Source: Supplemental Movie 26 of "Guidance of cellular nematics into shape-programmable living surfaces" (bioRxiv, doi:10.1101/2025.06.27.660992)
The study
The authors grow monolayers of NIH-3T3 mouse fibroblasts, elongated cells that align with their neighbours, on flat fibronectin micropatterns with thin non-adhesive lines that set the local cell orientation. This places topological defects, points where alignment is lost, at chosen positions. They measure forces in the attached layers and test what the layers do when released from the substrate.

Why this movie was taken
It is one of several detachment experiments with different defect arrangements. This one has six defects, including +1/2 defects (comet-like, with a head and a tail) oriented head-to-head. Adhesion is removed with collagenase, which digests the extracellular matrix. Other layers in the study were first given Blebbistatin to lower contractility; the caption does not say whether this one was. Single-panel phase contrast, with no fluorescent marker. The printed clock runs from 0 to 14 min over 86 frames, roughly 10 s apart; the related figure counts time from the start of collagenase treatment. Scale bar 250 µm.

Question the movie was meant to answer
What happens to the outline, cell arrangement and position of a layer with this defect arrangement during collagenase treatment, and where and when do any changes occur?

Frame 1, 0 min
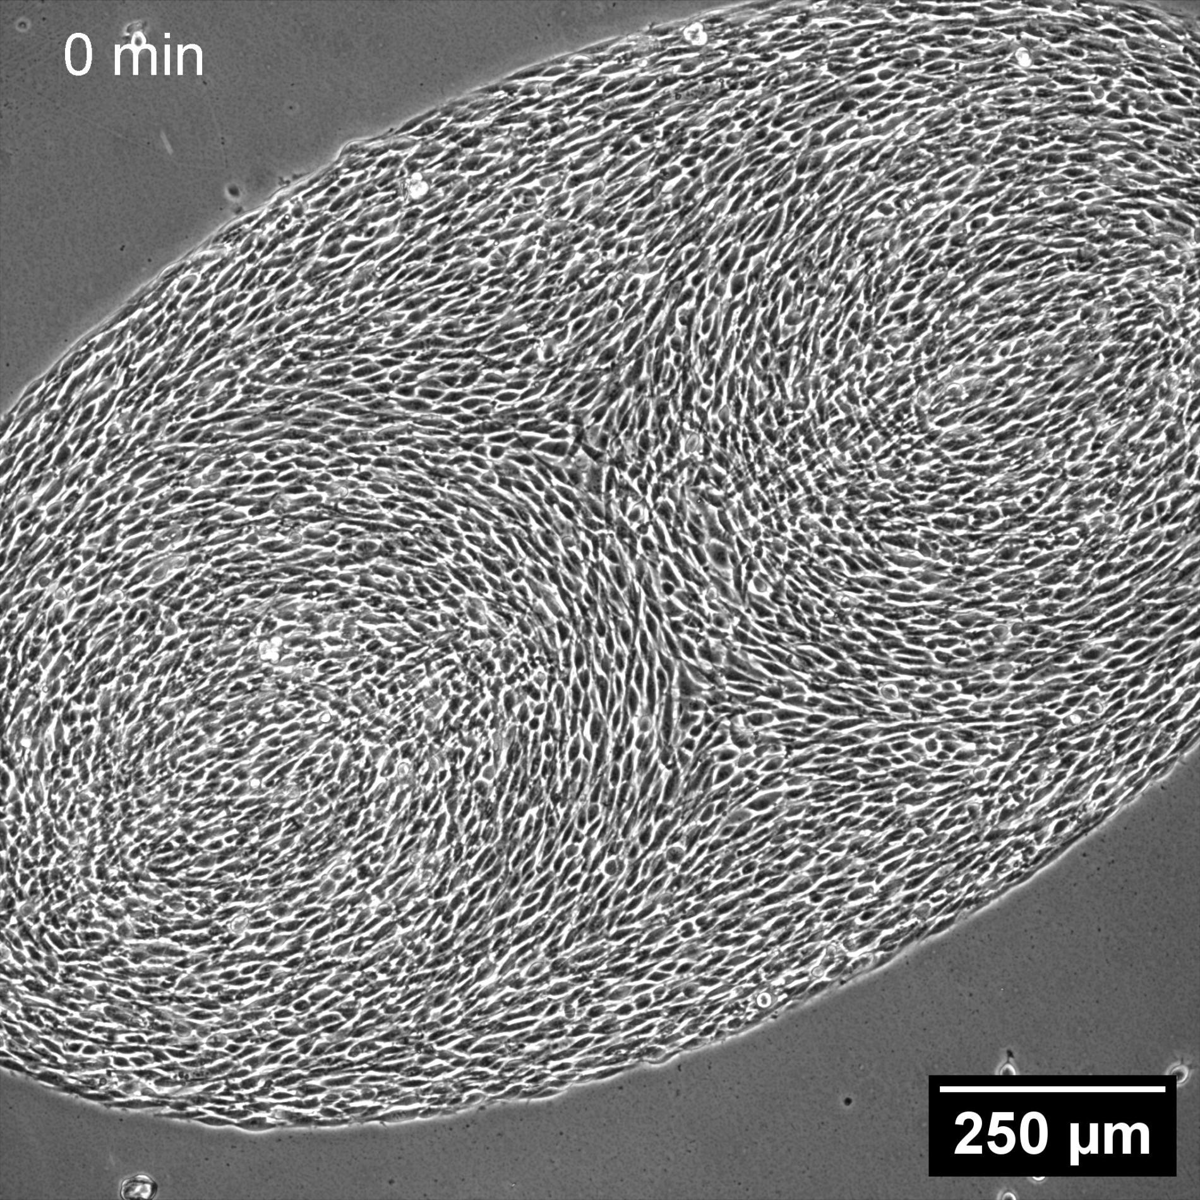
The fibroblast monolayer is a nematic tissue: each NIH-3T3 cell is elongated, aligns with its neighbours and, in general, pulls hardest along its own axis through actomyosin. Integrin adhesions to fibronectin, and to matrix the cells deposit, normally pass that pull to the substrate, while cell-cell contacts transmit it through the sheet. Cell orientation should therefore set the pattern of internal stress.

Here the cells run parallel to the smooth, convex margin and circle two elongated whorls. I read each whorl as a pair of +1/2 defects. The inner two point their heads at each other across a waist where cells lie crosswise, and at each end of that waist three aligned domains meet in a trefoil, a −1/2 defect. Four +1/2 and two −1/2 defects give the stated six and the net +1 that a margin-aligned layer requires. Cells look small and crowded in the whorl cores, larger and more spread near the trefoils.

The layer is still attached: it is continuous, its cells are spread, and its edge is neither retracted nor folded. Collagenase should remove the anchorage that balances contraction, testing whether stored stress reshapes the sheet, and whether defects decide where. How contractile these cells are is uncertain, since Blebbistatin treatment is unspecified.

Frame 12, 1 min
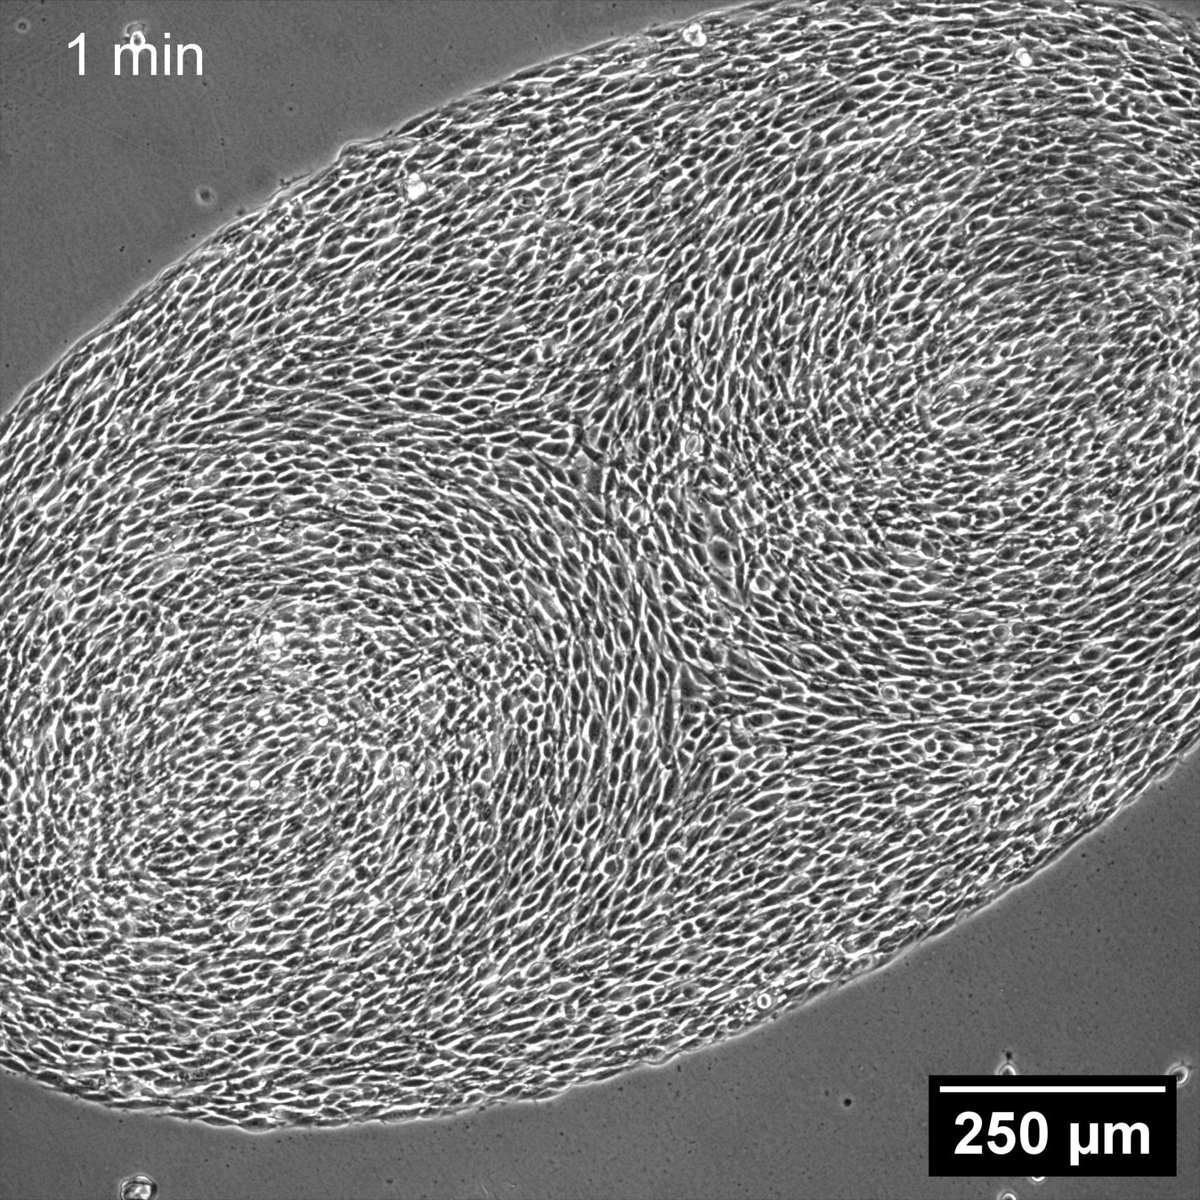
The fibroblast layer keeps its outline, but it is already yielding at the two +1/2 defects that face each other. Over just under two minutes the cells in both inner heads slide about 8 µm away from the waist, back along each whorl's axis toward the defect's tail. The slip starts within the first minute. Meanwhile the margin, flanks, trefoils and waist move by about 1 µm or less, and no tear or fold appears, so anchorage there still balances tension.

This direction is what contractile cells should produce: cells arched around the head pull it toward the tail. Myoblast monolayers, also contractile nematics, flow the same way at +1/2 cores, and their mobile defects drift at about 20 µm per hour (PMC10019763). The slip here is roughly ten times faster, so loosening anchorage is more likely than crawling. The sheet therefore probably carries some tension, although Blebbistatin use remains unknown and there is no pre-treatment record.

Collagenase cleaves collagen rather than integrins or fibronectin itself, so it probably loosens the matrix beneath the cells gradually, and the inner heads may simply be where load first exceeds grip.

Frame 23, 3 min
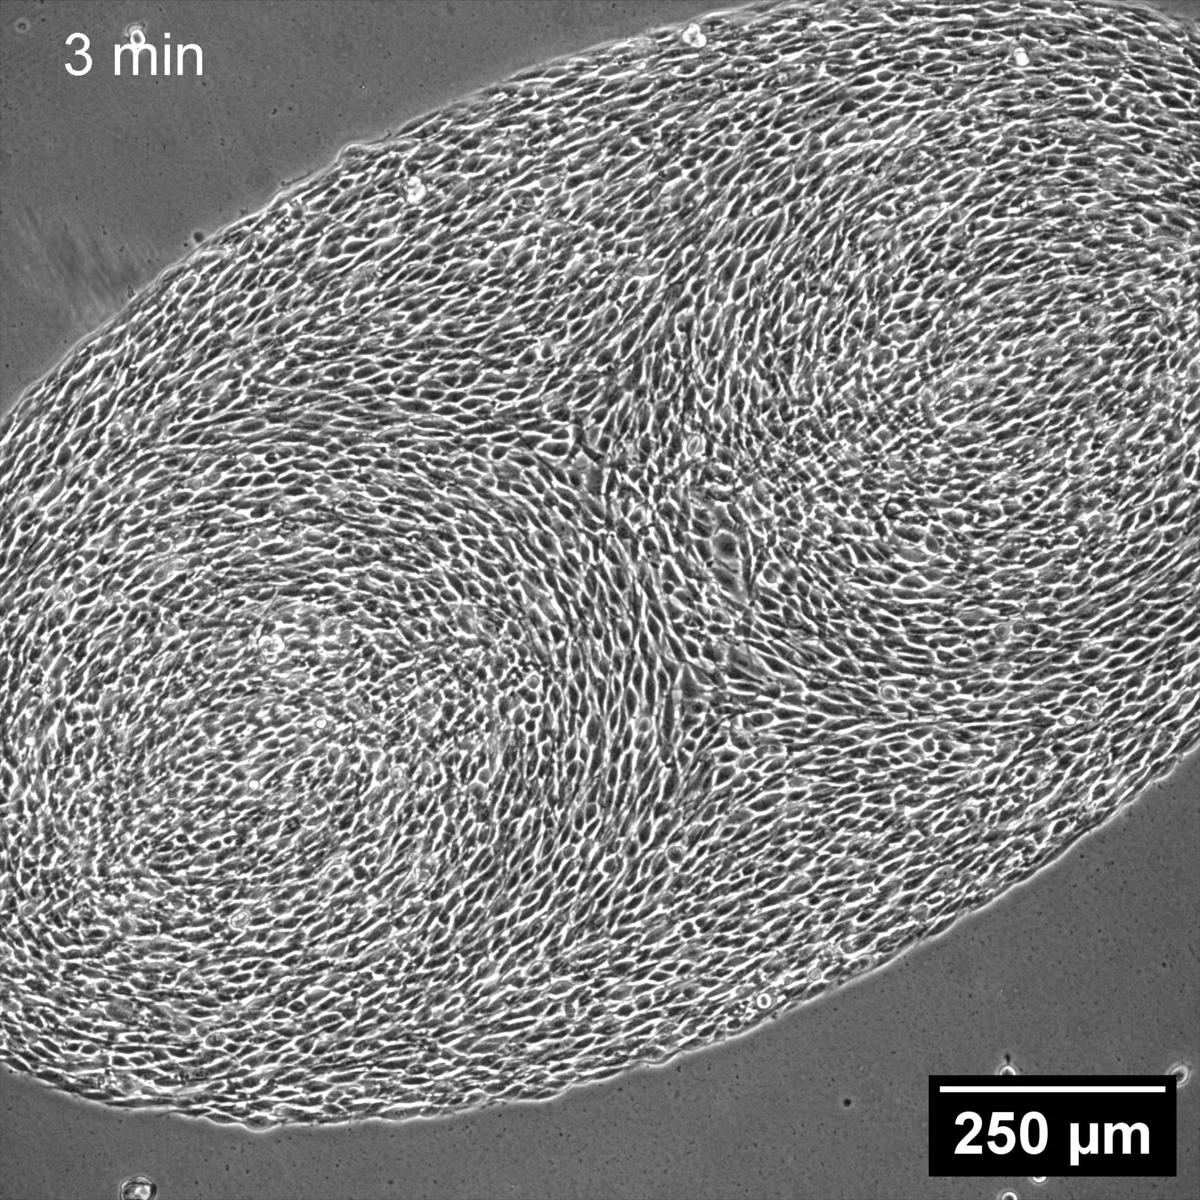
Slip at the inner +1/2 heads continues and becomes unequal: the far whorl's head slides another 10–13 µm toward its core and is speeding up, while the near head moves only about 5 µm. The cells behind the far head are compressed by several per cent, and the strip between that head and the waist is stretched by a similar amount. There, a few large, spread cells look longer and the flat, pale areas around them widen steadily.

The displaced region is a coherent patch a few hundred micrometres across, so the crowded head is probably shortening and pulling on sparser, perhaps weaker neighbours; one cell spreading or losing grip would not move so many others in the same direction. I would not yet call the pale area a tear.

Elsewhere the margin has crept by only a few micrometres, and the trefoils and crosswise waist cells hold still. Release is therefore still local and internal, centred on the head-to-head defects rather than on the edge. Uneven loosening of matrix could explain why one head leads, as could a difference in stored tension.

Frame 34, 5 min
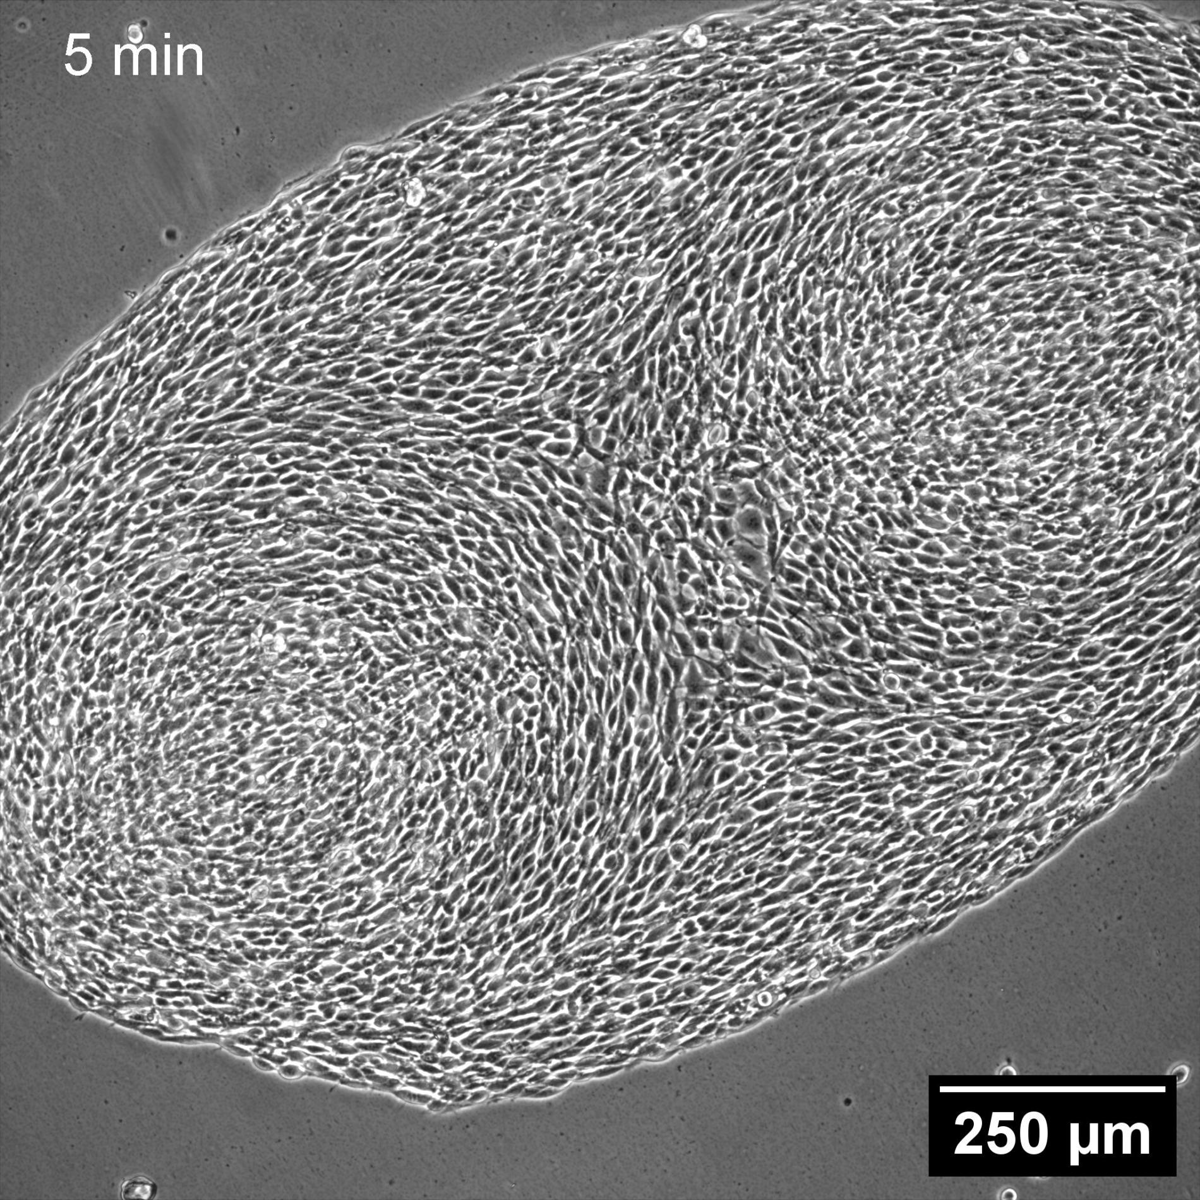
The fibroblast layer now releases at its edge as well as at its inner defects. Around the outer end of the near whorl, the margin creeps inward by 10–20 µm and then pulls back roughly 100 µm in the final 10 s. Cells between this edge and the whorl core become smaller and packed, while the core moves only about 10 µm toward the waist. The sheet is therefore shortening toward the core rather than sliding away whole. The abrupt phase suggests that, as collagenase removes links, load shifts to the remaining ones until they fail together. A blunt corner now marks where the freed edge meets margin that still holds.

The far whorl's inner head began to move well before this edge did, and it covers about 45 µm toward its core in this interval. It drags the large, spread cells beside the waist with it by about 40 µm, so these cells are being pulled rather than simply spreading. The near whorl's inner head, by contrast, has almost stopped. The waist is sparser on the far side but not torn; both trefoils and the crosswise cells remain recognisable.

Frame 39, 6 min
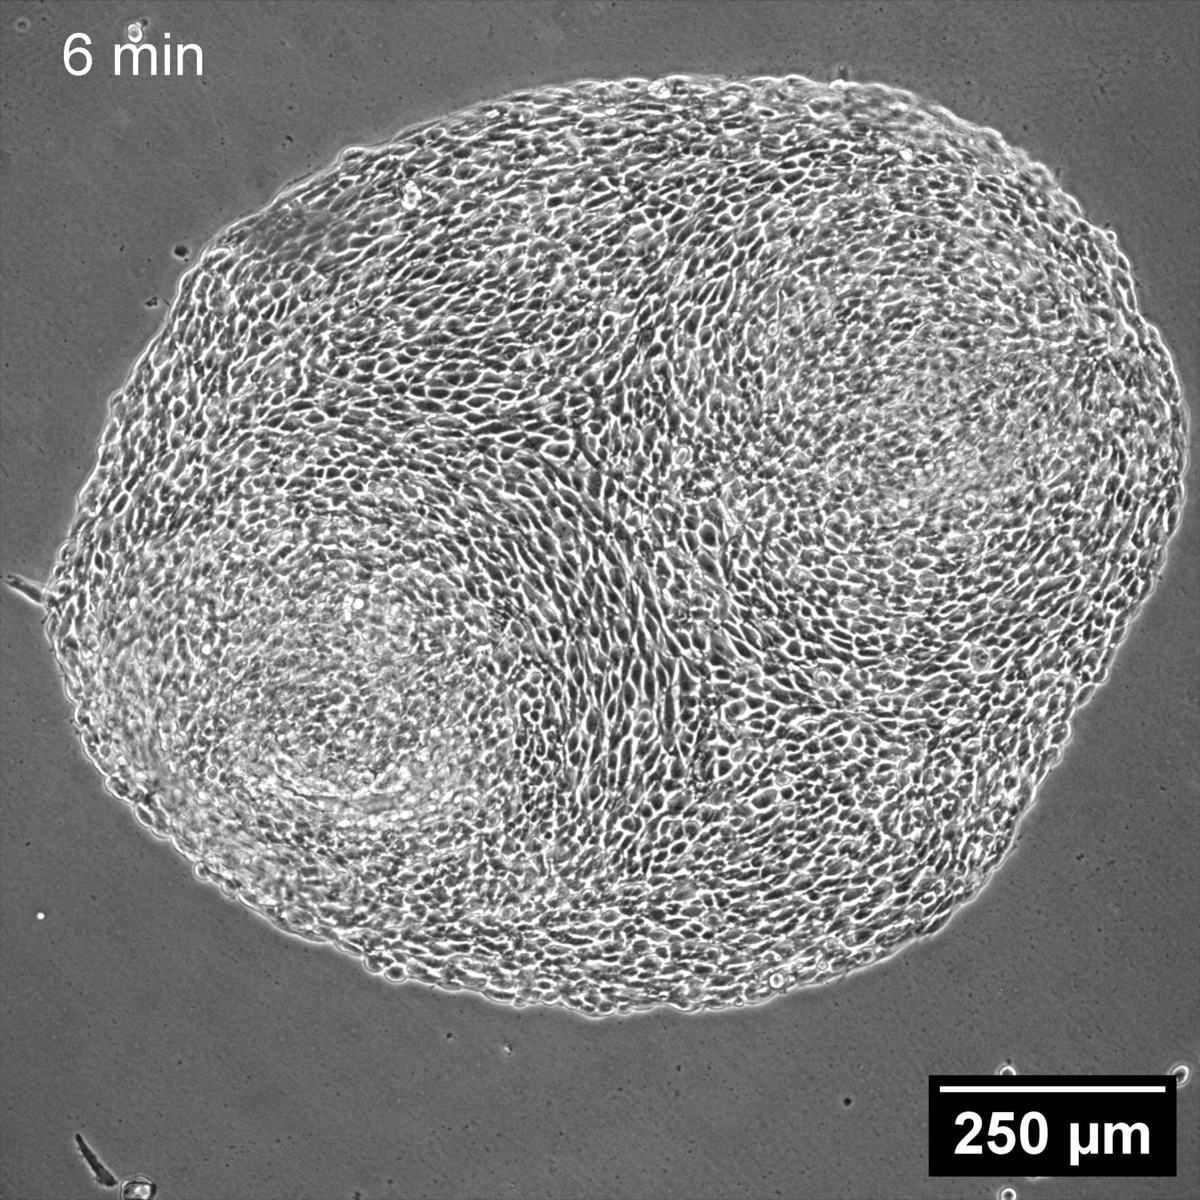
Release has spread to both ends of the fibroblast layer, which now contracts mainly along its long axis. The near end keeps recoiling, then the far end pulls into view within tens of seconds, leaving a rounder outline. The near whorl's core, almost still before, moves roughly 90 µm toward the waist, and the far whorl also draws inward. Width across the waist hardly changes. Flank cells lie along the long axis, so their own pull could explain this directionality, but parts of the flanks may also still be anchored: the upper one stays put between corners. A strand at the near tip may be a last tether.

Many flank cells become shorter and more polygonal, while the near core turns crowded and blurred, probably by thickening or lifting out of focus. The large, spread waist cells lose their flat outlines and the gaps close rather than tear, so recoil has relieved that stretch. The crosswise waist cells and both trefoils remain recognisable: the defect pattern deforms with the tissue.

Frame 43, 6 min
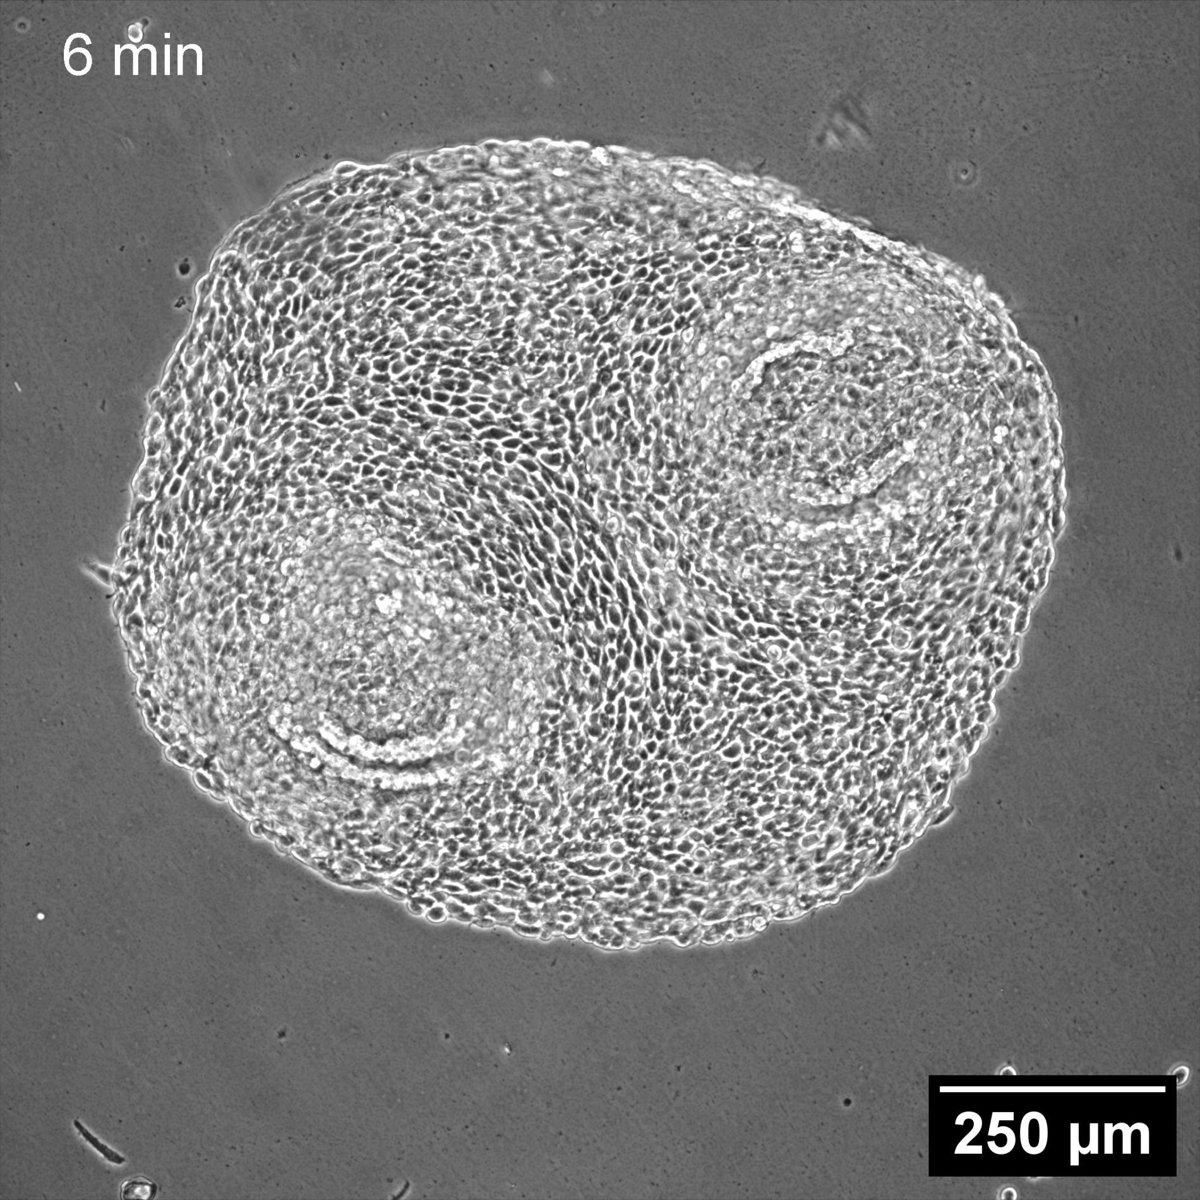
The freed fibroblast sheet is now probably buckling out of plane at its whorls. Rows of bright, rounded cells sharpen into concentric arcs, first on the outer side of the near whorl, then on both sides of the far core within seconds. They run parallel to the cells, as expected if circling cells shorten along their axes and the hoop contraction lifts each core into a dome, with the arcs as steep walls or creases. Phase contrast cannot show whether the bulge is up or down, and lateral compression could also fold the sheet.

Release has reached both flanks beside the far whorl. The upper one snaps inward roughly 130 µm and becomes straight and bright, probably curling; the lower one holds a blunt corner for longer, then gives way by about 65 µm in the last 10 s. The layer therefore starts to narrow, though still more along its length, and lengthwise shortening slows as stored tension dissipates. The crosswise waist stays flat and aligned. The near-tip strand travels with the margin, so it is not a fixed tether.

